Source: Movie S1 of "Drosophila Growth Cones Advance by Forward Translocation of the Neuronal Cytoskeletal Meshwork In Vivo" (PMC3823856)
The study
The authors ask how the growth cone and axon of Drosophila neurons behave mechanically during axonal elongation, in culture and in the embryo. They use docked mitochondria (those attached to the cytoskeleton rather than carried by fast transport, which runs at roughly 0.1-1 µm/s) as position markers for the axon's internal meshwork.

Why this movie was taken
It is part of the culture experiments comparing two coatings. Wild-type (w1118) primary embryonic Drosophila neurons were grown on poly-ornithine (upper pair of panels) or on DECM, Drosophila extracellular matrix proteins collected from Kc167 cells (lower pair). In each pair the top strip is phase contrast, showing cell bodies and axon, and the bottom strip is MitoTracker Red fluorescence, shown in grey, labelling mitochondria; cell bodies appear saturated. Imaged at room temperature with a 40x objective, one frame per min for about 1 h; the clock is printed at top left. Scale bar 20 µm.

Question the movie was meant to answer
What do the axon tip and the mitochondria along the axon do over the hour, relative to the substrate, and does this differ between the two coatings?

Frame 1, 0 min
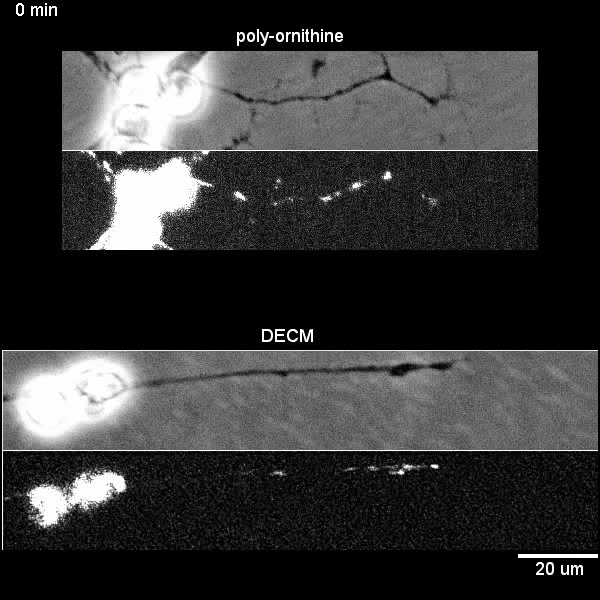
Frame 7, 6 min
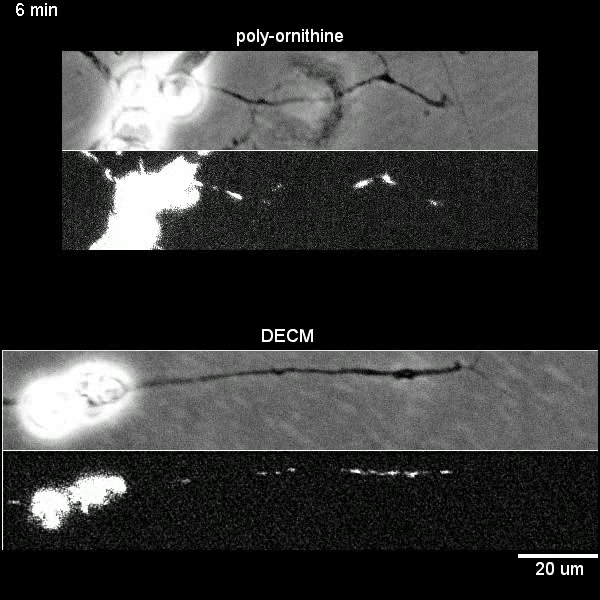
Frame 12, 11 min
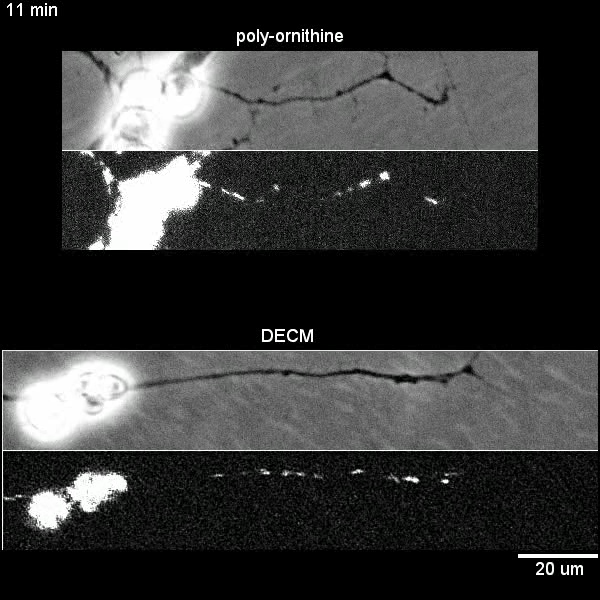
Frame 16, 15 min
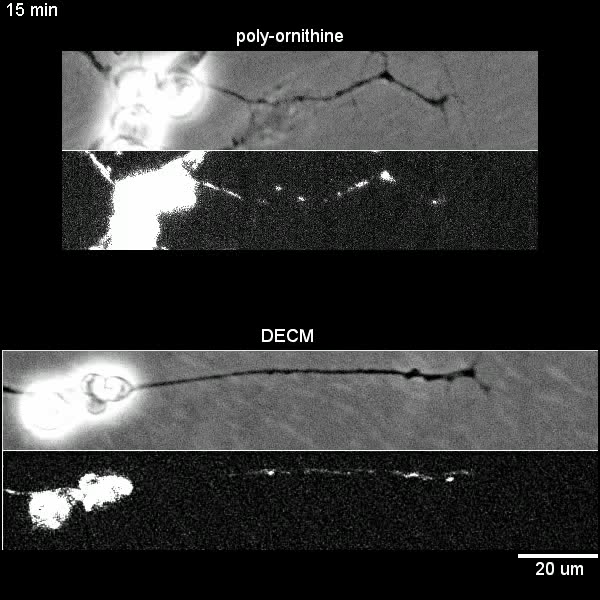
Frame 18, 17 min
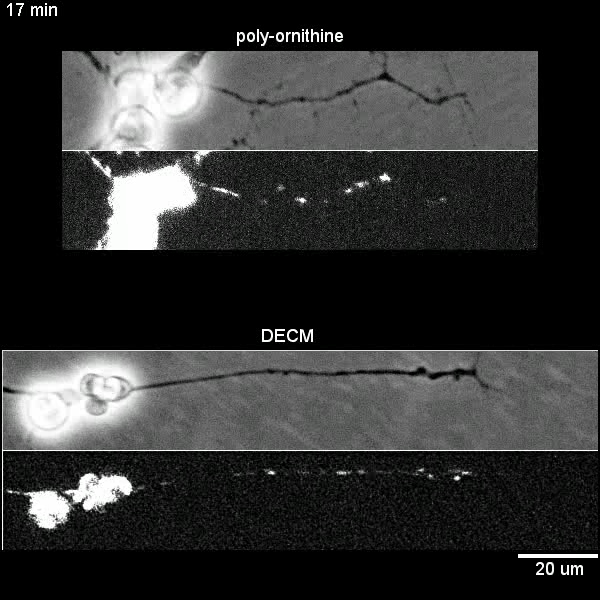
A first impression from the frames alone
The proximal shaft shortens while the distal shaft lengthens, around a still point in the middle. Seen: the axon's exit from the soma moves about 5 µm toward the mid-shaft swelling, which stays within 1-2 µm, while the distal bulge moves about 19 µm the other way. A mitochondrion in the proximal shaft also moves toward the middle (about 4 µm, 30-59 min), so the shaft itself seems to close up and not just its visible exit. The background predicts at most forward transport of the meshwork, not a mid-axon zone with shortening on one side and stretching on the other. Inference: an actomyosin-contractile proximal shaft could tow the soma, or growth-cone tension could be transmitted past a weak mid-axon attachment. Some of the length credited to the axon relative to its soma is therefore lost proximally. Rolling or crawling of the clump, and slow motor transport of that one mitochondrion, remain alternatives.

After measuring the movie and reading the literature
Cell body advances and the rear axon shortens
In the one fly neuron filmed on extracellular matrix, the cell body crept about 5 µm forward while the middle of its axon hardly moved, so the rear part of the axon shortened as the front part lengthened.

First the limits: this is one axon on DECM. Force, myosin and tubulin marks are not imaged, no second DECM axon is available, and Movie S3 does not show the relevant region. The cause is therefore untested.

A growing axon is usually pictured as anchored at its cell body and pulled out at its tip. In this neuron the substrate is fixed to about 0.1 µm, yet the soma exit advances about 5 µm in the hour by fluorescence edge, phase halo and template matching. The front cell moves about three times as far as the rear cell. Two seeded mid-shaft mitochondria creep at about 2.5 µm/h while the soma moves at 4-6 µm/h, and an unseeded tracker agrees for the one it recovers. The distal bulge moves at about 20 µm/h and the shaft behind it thins. The rear shaft stays straight, so lost length is not folded up in the plane. The poly-ornithine clump does not advance.

The claim that the proximal shaft itself closes up is weaker. One mitochondrion 22 µm from the soma moves 4.4 µm forward in 29 min, and the mitochondrion-to-middle spacing falls by 2.4 µm. But its pace is uneven: in the unseeded tracks it outruns the soma in one stretch and lags in the next, and other objects drift backward or run forward. Soma-to-mitochondrion distance grew by about 1 µm, so shortening was not seen there. Slow transport of these few mitochondria is a serious alternative. The middle is slow, not strictly still, and the swelling may not be one object.

My preferred account, at about even odds, is a loosely attached soma and part of the proximal shaft moving onto a slower middle while growth-cone traction stretches the rest. Contraction, transmitted tension and soma crawling cannot be separated.

The paper plots this same axon. Its Figure 2H-J contains the moving soma edge and arrows that are fast, slower, then fast again from soma to tip, with no comment that I found. The text assumes a fixed cell-body end. The pooled 40-neuron profile falls toward the soma, which speaks against this being typical. Later modelling from the same laboratory links soma advance to weak adhesion. What is left as new is a mid-shaft velocity minimum in one axon. The movie and figure scale bars disagree about twofold.

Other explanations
1. Slow or intermittent motor transport of the proximal mitochondria, so only the soma-exit motion is meshwork or cell movement (about 0.3, raised after). For: A changes speed, other objects in the shaft drift backward or run forward, and faint phase marks at 155 and 205 px barely move, though those may be the fixed striped substrate. Against: the authors class the two proximal tracks as docked (green arrows, Figure 2J). Even then the soma-to-mid distance still shortens; where along the shaft it shortens becomes unknown.
2. Soma clump crawls or rolls and pushes or overruns the exit (about 0.2). For: the clump changes shape and a round body travels with it; an advancing soma could cover or absorb axon at its exit, which was not excluded. Against: no buckling.
3. Halo, threshold, drift or display artefact (under 0.05). Against: fixed substrate, three agreeing soma measures, and no such shift in the other panel.
4. The swelling is a substrate spot or successive beads (about 0.4, as a correction that can coexist with the others). B and C are slow independently of it.

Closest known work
Nearest opened: PMC3823856 (source): same axon, kymographs and docked velocities. New beyond it is only the statement that the soma-to-mid distance shortens while the distal shaft lengthens in this axon.
PMC11142150 (preprint, opened; journal version PMC11524947 seen in search only): active fluid model; a weakly attached soma advances at the velocity of the axon in migration, an attached one stays still in outgrowth. Same: soma advance follows from adhesion. Differs: passages read give uniform or monotonic axonal profiles, not a mid-shaft minimum.
PMC6275320 (opened, passages): neurons as active fluids with strong growth-cone and weaker axonal contraction; velocity gradients linked to thinning. No measured proximal convergence in the passages.
PMC5544698 (opened, passages): bulk forward flow in the distal axon; array near the cell body said to be stationary.
PMC5660205 (abstract only): Drosophila axons contract by actomyosin.
PMC11790904 (abstract only): leading-process tension induces soma translocation in migrating neurons.

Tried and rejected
Library phase correlation for drift failed on an argument error; replaced by normalised cross-correlation. Block-wise kymograph velocities were unstable, with weak peaks and mixed signs (proximal phase blocks from -2 to +4.5 µm/h, fluorescence blocks up to +15), so are not used; the phase ones do not support proximal forward motion. Faint phase marks were rejected as shaft markers. The whole-hour bulge track switched objects. The brightest-pixel check of A failed at 51 min. In-plane buckling was tested and not seen. Proximal thickening was too confounded by focus. The unseeded linker recovered only three tracks of 9 or more points proximal to 345 px. The poly-ornithine fluorescence edge jumped to other objects and was replaced by template matching.

